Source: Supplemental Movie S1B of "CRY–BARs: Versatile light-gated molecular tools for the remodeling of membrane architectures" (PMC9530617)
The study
The authors build light-controlled proteins by fusing the plant photoreceptor Cry2, which self-associates in blue light, to the I-BAR domain of MTSS1, which binds the membrane lipid PIP2. They express them in cultured cells and neurons and test what blue light does.

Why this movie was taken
It is part of the basic test of one fusion, Cry2-mCh-IBAR, in live HEK293T cells (human embryonic kidney line). Single panel, greyscale, widefield fluorescence; brightness reports the mCherry tag, so the fusion protein itself. The focal plane differs from that of companion Movie S1A and was chosen for viewing filopodia. The whole cell is illuminated. One image every 30 s; the printed clock (min:sec) runs from 00:00 (labelled Pre-activation) to 26:00 (Post-activation). Blue pulses (470 nm, 50 ms, every 30 s) start at 5:00. The caption is inconsistent on when they stop (19:30 or before 17:00), so follow the printed labels. Scale bar 10 µm.

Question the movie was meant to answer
Do the distribution of the protein and the shape or protrusions of the cell differ before, during and after blue light, and if so where and when?

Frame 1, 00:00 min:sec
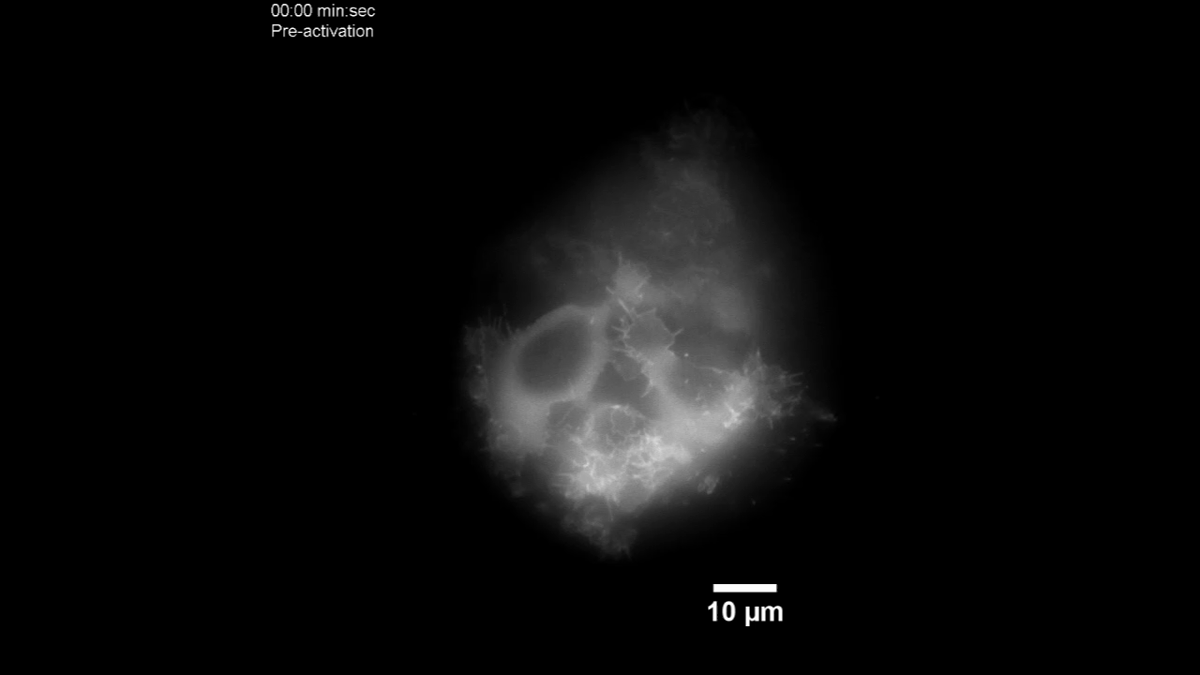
Cry2-mCh-IBAR couples a light-driven self-association switch to a domain that reads and bends membrane. The I-BAR domain of MTSS1 is a dimer with a convex, positively charged face. In other work I-BAR domains bind PIP2 on the inner leaflet of the plasma membrane and use that face to push membrane outward (PMC2682576), supporting filopodia-like protrusions that still need actin to last. Blue light makes Cry2 oligomerize, so it should raise the number of I-BAR domains per cluster and strengthen binding through avidity. The experiment asks whether this moves the protein from cytosol to membrane, or changes the protrusions.

Before any blue pulse, the fusion is already divided between pools, probably in several touching cells rather than one: a much dimmer body lies above the bright area, and spike-edged gaps divide the middle. A smooth haze fills the cytoplasm and surrounds a dimmer oval about 13 µm long, probably a nucleus that largely excludes the protein. A second pool marks thin membrane: short spikes fringe the margins and the edges of the gaps, and a dense tangle of bright filaments covers the lower part of the group. Filopodia-like protrusions therefore exist in the dark state, perhaps because overexpressed I-BAR binds PIP2 without clustering, or because HEK cells make them anyway. Brightness in the tangle partly reflects stacked membrane in widefield, so any light effect must be judged against this busy baseline.

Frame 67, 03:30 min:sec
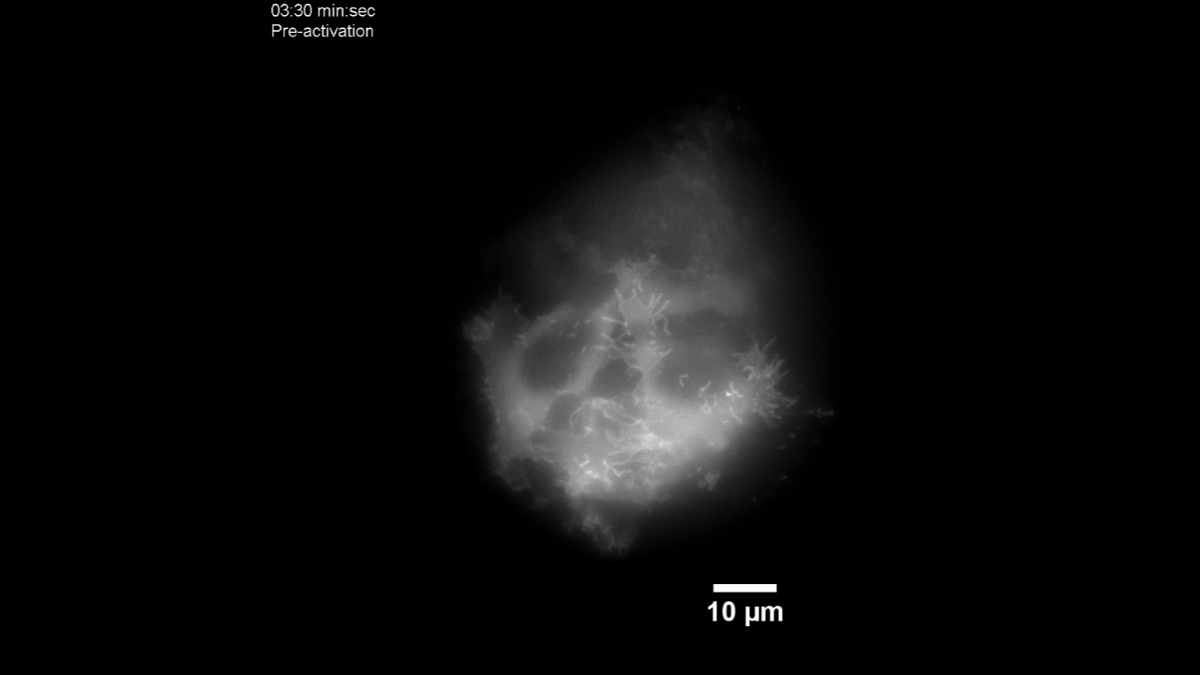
The filopodia-like protrusions are already restless in the dark, reshaping within 30 s to a minute with no blue light. Spikes along the central cytoplasmic strip change length, angle and number; several gather at its upper end by 01:30, and by 02:30 they form a fan of finger-like processes several µm long. This pace fits ordinary actin-driven extension and retraction, with unclustered I-BAR perhaps stabilizing the curved membrane, though actin is not labelled here.

Some of the change is focal: the whole group blurs at 02:00, then sharpens in what seems a slightly different plane, with a softer nuclear outline. Refocusing cannot explain all of the new filaments, because short curled segments near the right margin and the first rods over the nucleus were present by 01:30, before the blur. More rods and a hooked filament appear afterwards, so growth on the upper surface and refocusing probably both contribute. The curling suggests flexible processes not held along their length by the substrate.

The cytoplasmic haze persists, so there is no clear shift of the fusion to membrane before activation. Sharper or more numerous filaments alone will not prove a light response.

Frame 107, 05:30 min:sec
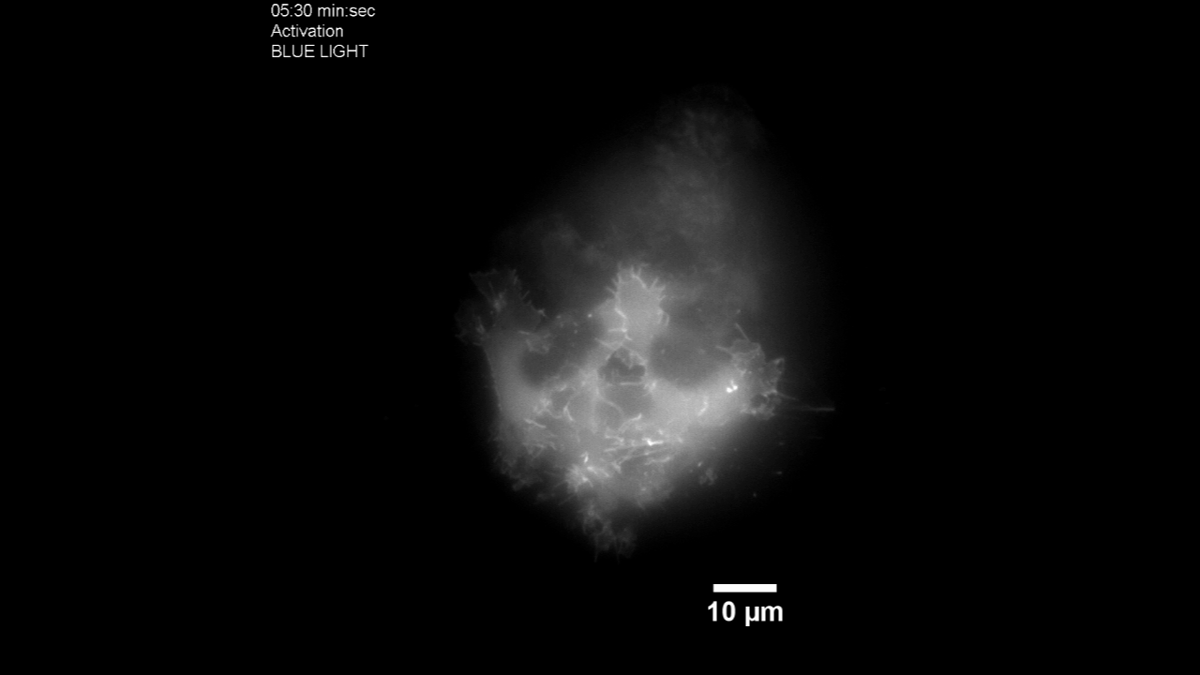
The cells' protrusions have been reshaped without yet clustering the fusion: at 05:30 the spikes are still smooth and slender, as in the dark. Up to 05:00, although that image already carries the blue-light label, the changes are the gradual restlessness of the dark state. Between 05:00 and 05:30 almost everything then differs at once. The upper end of the central strip becomes a broad lobe ringed by short spikes, the gaps below it are redrawn, and filaments stand out more crisply in the lower tangle.

The size of this jump is unlike any other 30 s step, but about what these cells accumulate over 1.5–2 minutes in the dark. A companion movie makes a similar jump as its blue pulses start, so an unrecorded pause while the pulses were set up is the likeliest reading, perhaps with a small focal change. Cry2 clusters with half times of tens of seconds in other work (PMC5601944), so one or two pulses could have begun to act, but nothing here requires it.

The thin lobe at the left margin had been widening since about 03:00 and continues, so it too is not a light response. The dim oval loses its upper cytoplasmic rim as the cell reshapes. Haze persists, so wholesale translocation to membrane is not evident; a light response would need to build over further pulses.

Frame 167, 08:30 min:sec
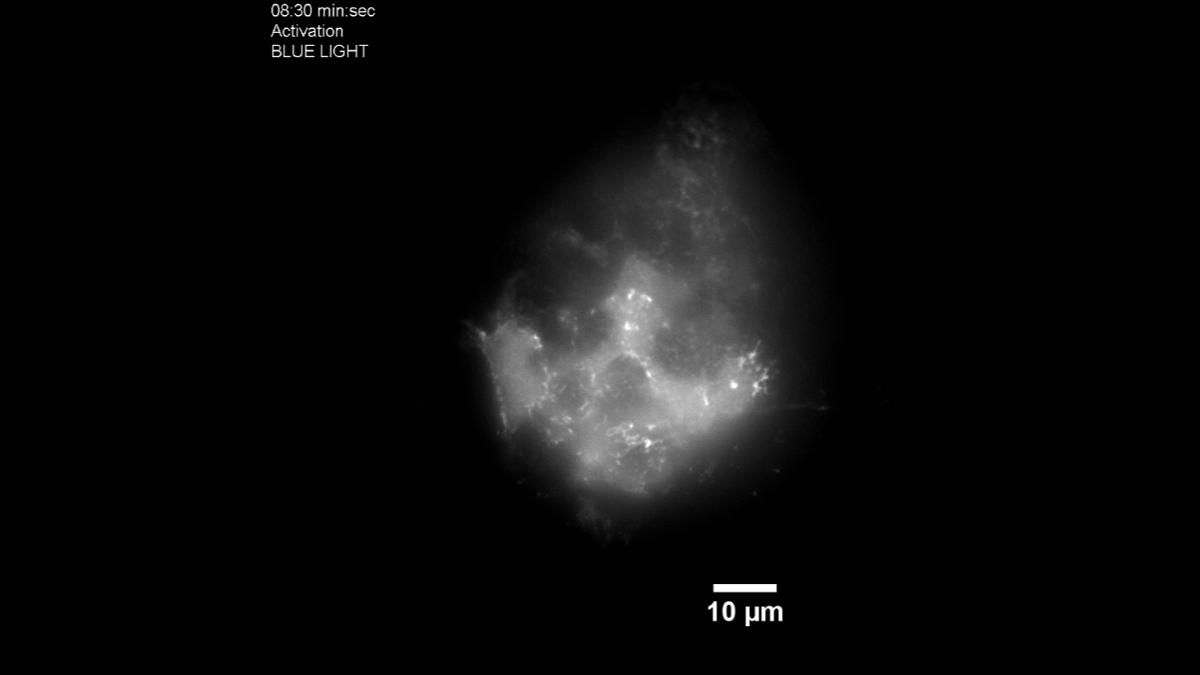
Under blue pulses the fusion condenses from continuous filaments into bright spots and short, kinked segments while the thin cell margins draw back. Compact bright peaks rise by about 40% between 05:30 and 06:00, when spikes ringing the central lobe first bead; puncta have largely replaced them by 07:00. In the lower tangle, long straight filaments give way to curled, looped and fragmented ones, while knobby bright tips replace the slender processes at the right margin. Specks also emerge over the dimmer upper region.

The left thin lobe and the lower fringe retract over the same minutes: fusion signal in the lower left margin falls by about 60% from 05:30 to 08:30, and a few small spots stay behind near its former edge, like retraction remnants. Focal drift is an unlikely cause, since spots resting beyond the cells stay equally sharp. Cry2 oligomerization probably gathers membrane-bound I-BAR domains into patches, and protrusions shorten or collapse as their membrane and actin reorganize.

This is remodelling of existing protrusions rather than a burst of new filopodia. The haze persists, so recruitment from cytosol is at most partial; a small, nearly uniform dimming at 06:00 also occurs in a companion fusion that does not cluster, so it is probably mCherry's own response to blue light. That fusion keeps its form under blue light, which makes general light stress less likely here.

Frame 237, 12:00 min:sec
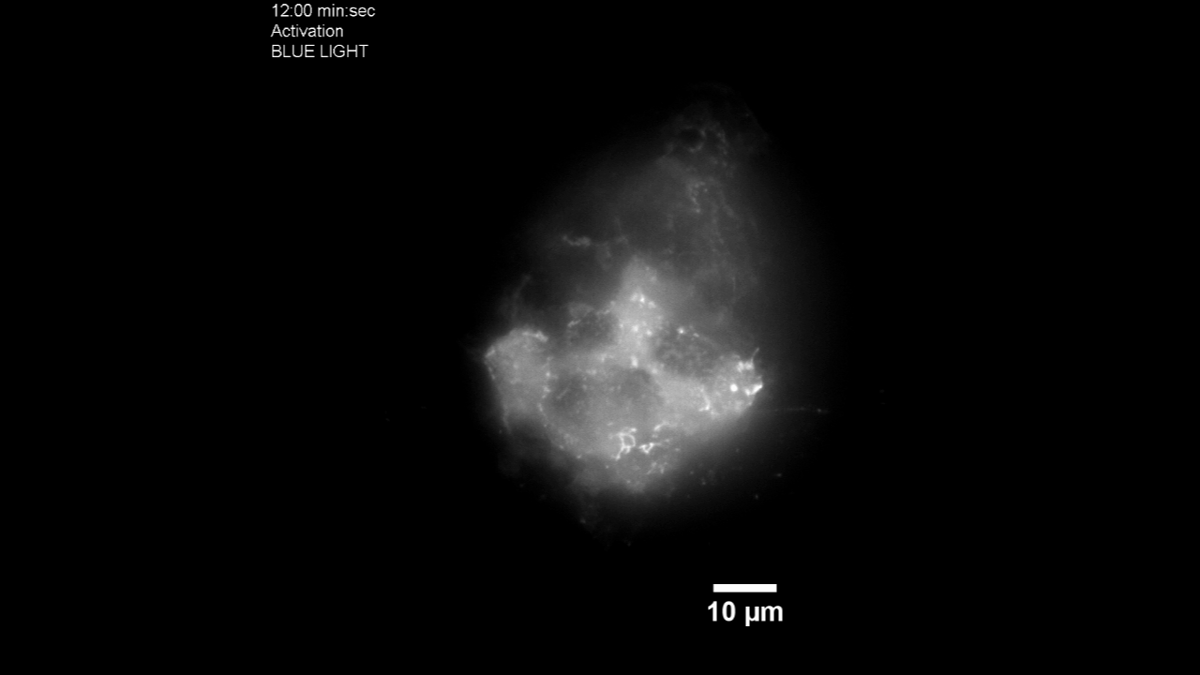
The light-driven remodelling has slowed and is now consolidating: Cry2-mCh-IBAR stays gathered in fewer, thicker membrane structures as pulses continue. At the right margin, separate knobby processes draw closer from about 10:30 and by 12:00 form a compact bright edge slightly nearer the cell body, while spikes along the left lobe's outer side shorten or fade. The lower margin keeps withdrawing, but more slowly than before. Larger I-BAR clusters probably hold neighbouring membrane together as protrusions retract, though the movie cannot separate fusion from crowding.

In the lower tangle, short segments give way by 12:00 to a looped, branched thread, so the fragmentation noted earlier is not one-way. Clustered I-BAR may be stabilizing folded or tubular membrane there. Puncta also gather over the dim areas on either side of the central lobe from about 10:00, probably on the upper cell surface, so clustering is not confined to the margins. The long thin process on the right persists throughout, so light does not dismantle every protrusion.

Cytoplasmic haze remains strong, arguing against wholesale recruitment. It also fills in beside the left lobe, where surface segments thin out, as that cell changes shape or the focus shifts slightly.

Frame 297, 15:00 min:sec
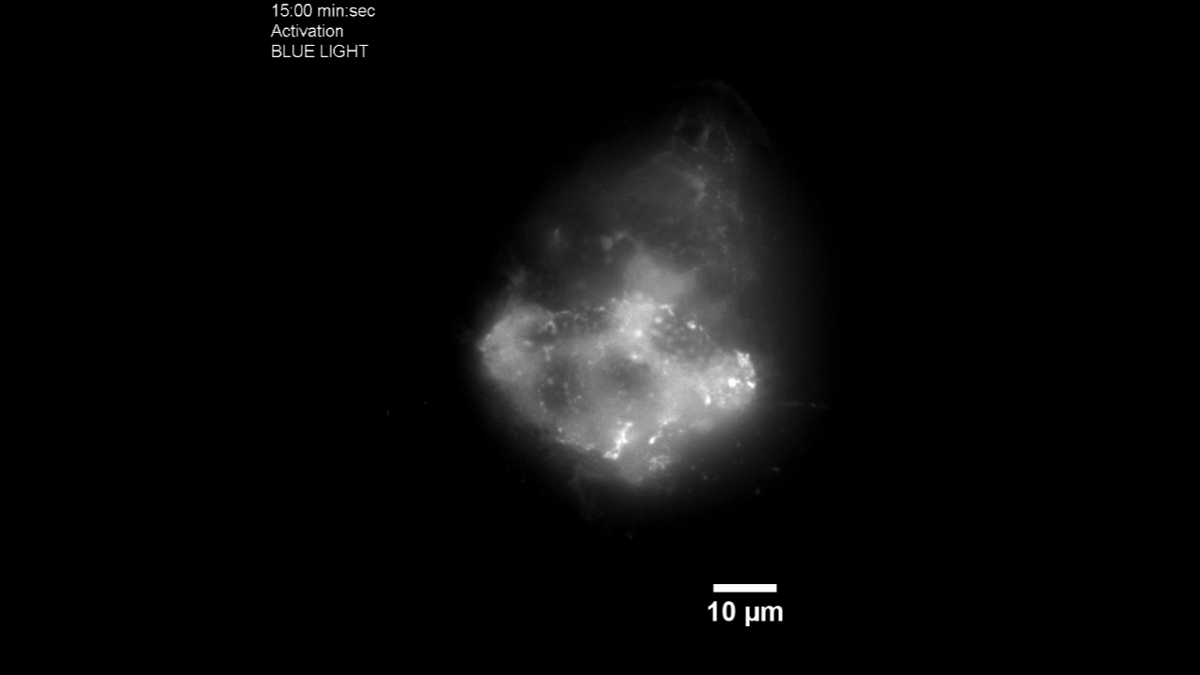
Sustained blue light keeps Cry2-mCh-IBAR gathered at the surface, but the clustered membrane is still being rearranged. In the lower tangle, the looped thread closes into a dense clump by about 13:30, then draws out into a thick, branched rod by 15:00. This weakens my suggestion that clustering was stabilizing the loop's shape. Avid I-BAR patches probably hold the folds together while membrane tension and actin, unlabelled here, reshape them.

The puncta and short segments scattered since about 10:00 between the left and central lobes line up by 13:00–14:00 along the upper boundary there. Clusters may be collecting at a cell edge or contact, though a small focal shift could also align them in view. At the right margin, the upright spike is lost and the bright edge becomes a knot of spots.

The left lobe rounds up and loses its bright upper rim, while smooth cytoplasm widens above the central lobe. The lower left margin reaches its most withdrawn state, with about a fifth of the fusion signal it had at 05:30, so the cells have pulled in their thin skirts as clusters formed; the order fits a consequence of clustering but does not prove it. Strong haze still gives no evidence of wholesale membrane recruitment.

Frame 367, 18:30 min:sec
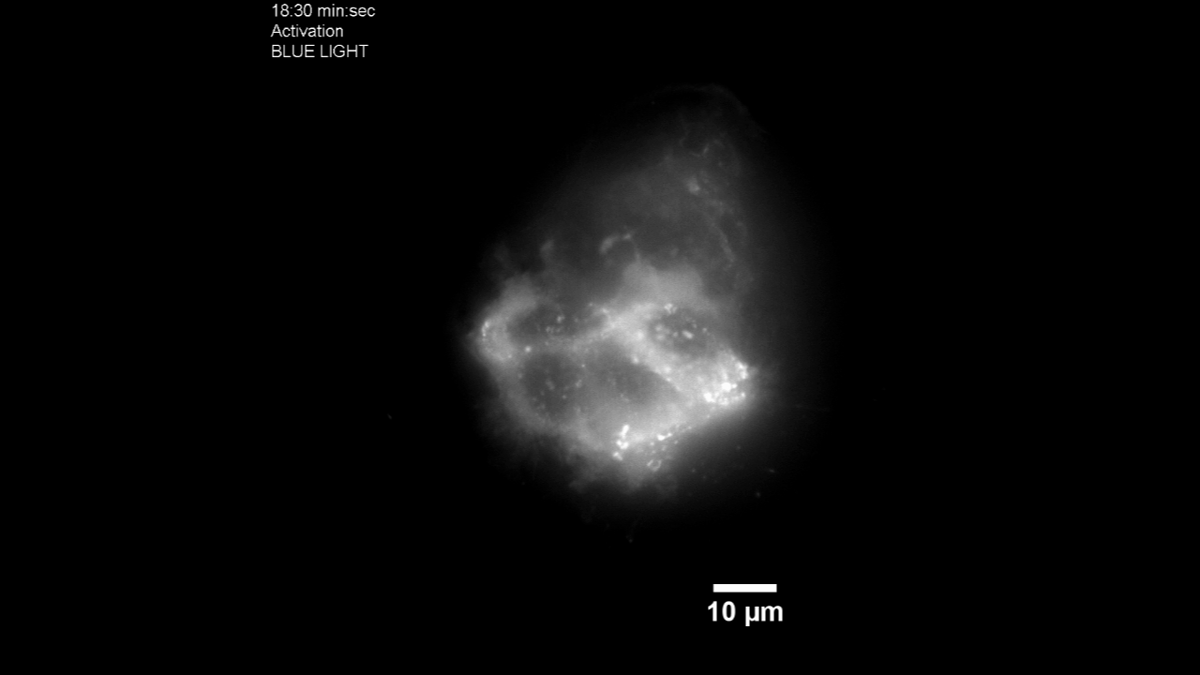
Cry2-mCh-IBAR passes from thread-like membrane into compact aggregates, while the first signs of recovery appear at the edges. The thick branched rod in the lower tangle begins to bead at about 16:00 and by 18:30 is a short stack of separate blobs, and the knot at the right margin packs into a larger bright mass. Clustered I-BAR domains probably hold patches of PIP2-rich membrane together as the tubes or folds between them thin, break or retract. Internalization is also possible, but no membrane or endosome marker tests it.

Elsewhere clustering has stopped advancing. Puncta over the lower left dim oval fall from about ten at 16:00 to four at 18:30, and the withdrawn lower left margin puts out a faint, feathery fringe from about 17:30. The printed label still says blue light, but the whole field brightens by about 2% at 16:00, reversing part of the 06:00 dimming; companion movies show such a step when their pulses end. Pulses may therefore have stopped near 16:00, as one version of the caption allows, and this may be early dark recovery. If the label is right, the cells are relaxing under light.

The lower right edge straightens, suggesting local tension, and the long right-hand process nearly fades. Several nucleus-sized dim ovals, about 8–13 µm long, are now clearer, confirming a group of cells; the puncta over them probably lie on the surface. Haze remains strong.

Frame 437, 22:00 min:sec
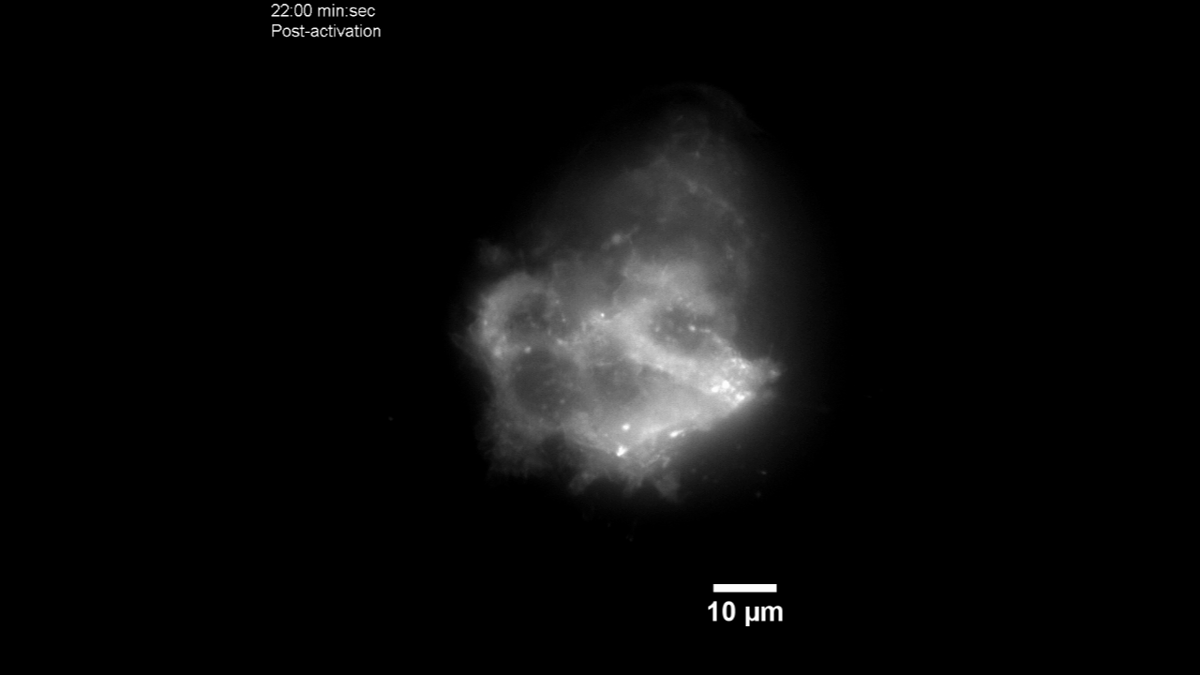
Cry2-mCh-IBAR clusters go on thinning out while the cell margins spread, and the label now reads post-activation from 20:00. Puncta over the lower left nucleus-sized oval, already dwindling, are nearly gone by 22:00. The stacked blobs in the lower tangle hold until 21:00, then are reduced to two separate spots. Cry2 multimers have a half-life of about 5.5 min in other work (PMC8203837), so weakened avidity probably lets some I-BAR leave the patches. The large mass at the right margin and several puncta over the right-hand oval persist, so reversal is partial at best.

Thin, ruffled membrane widens along the lower left and lower edges, where fusion signal in the lower left margin nearly doubles after 18:30, and a feathery protrusion extends beyond the right-hand mass. Both were under way before the label changed, and overall brightness does not step at 20:00 as it did at 16:00. This spreading therefore either began under light or, more probably, follows pulses that ended near 16:00.

A faint line along the boundary between the left and central lobes, present by 19:00, sharpens into fine threads at 21:00 and a loose mesh by 22:00. This may be filamentous membrane returning as clusters loosen, but a focal shift could both reveal it and dim the puncta.

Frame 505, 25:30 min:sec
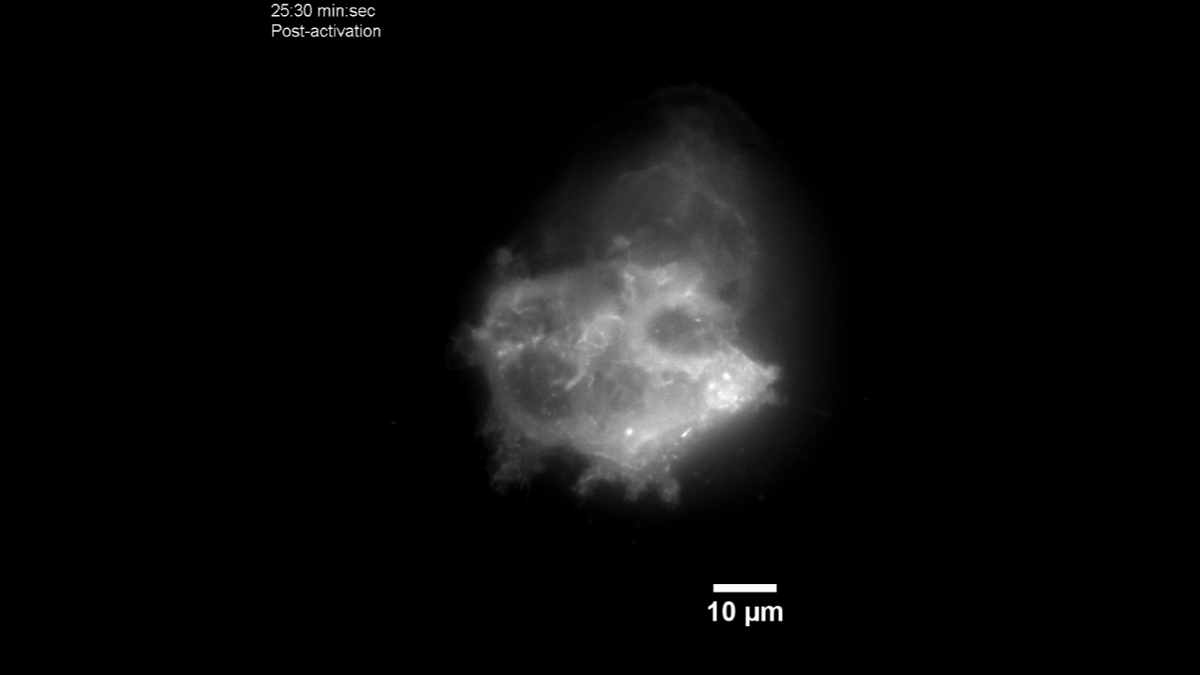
With blue light off for about six minutes by the printed label, and perhaps for nearly ten, Cry2-mCh-IBAR is returning from compact clusters to thread-like membrane, as expected if Cry2 oligomers are dissociating and their hold on PIP2 is weakening. Of the two spots left from the lower tangle, the one at the cell edge fades by 24:00 while the other persists. The right-hand mass softens into haze around a few bright spots, and puncta over the right-hand oval dwindle. From about 23:30 threads thicken along the boundary between the left and central lobes, forming curled filaments and a loop several µm long by 25:30; others arch over the upper left oval.

This favours reversible clustering over lasting light damage, as does the continued elaboration of the lower ruffles into distinct lobes. The recovery is of form rather than place, since the original lower tangle does not return. Unclustered I-BAR probably spreads along curved surface membrane again. A focal shift contributes, because a spot beyond the cells that stayed sharp through the blue-light period softens from about 22:30, so some threads may simply have come into view.

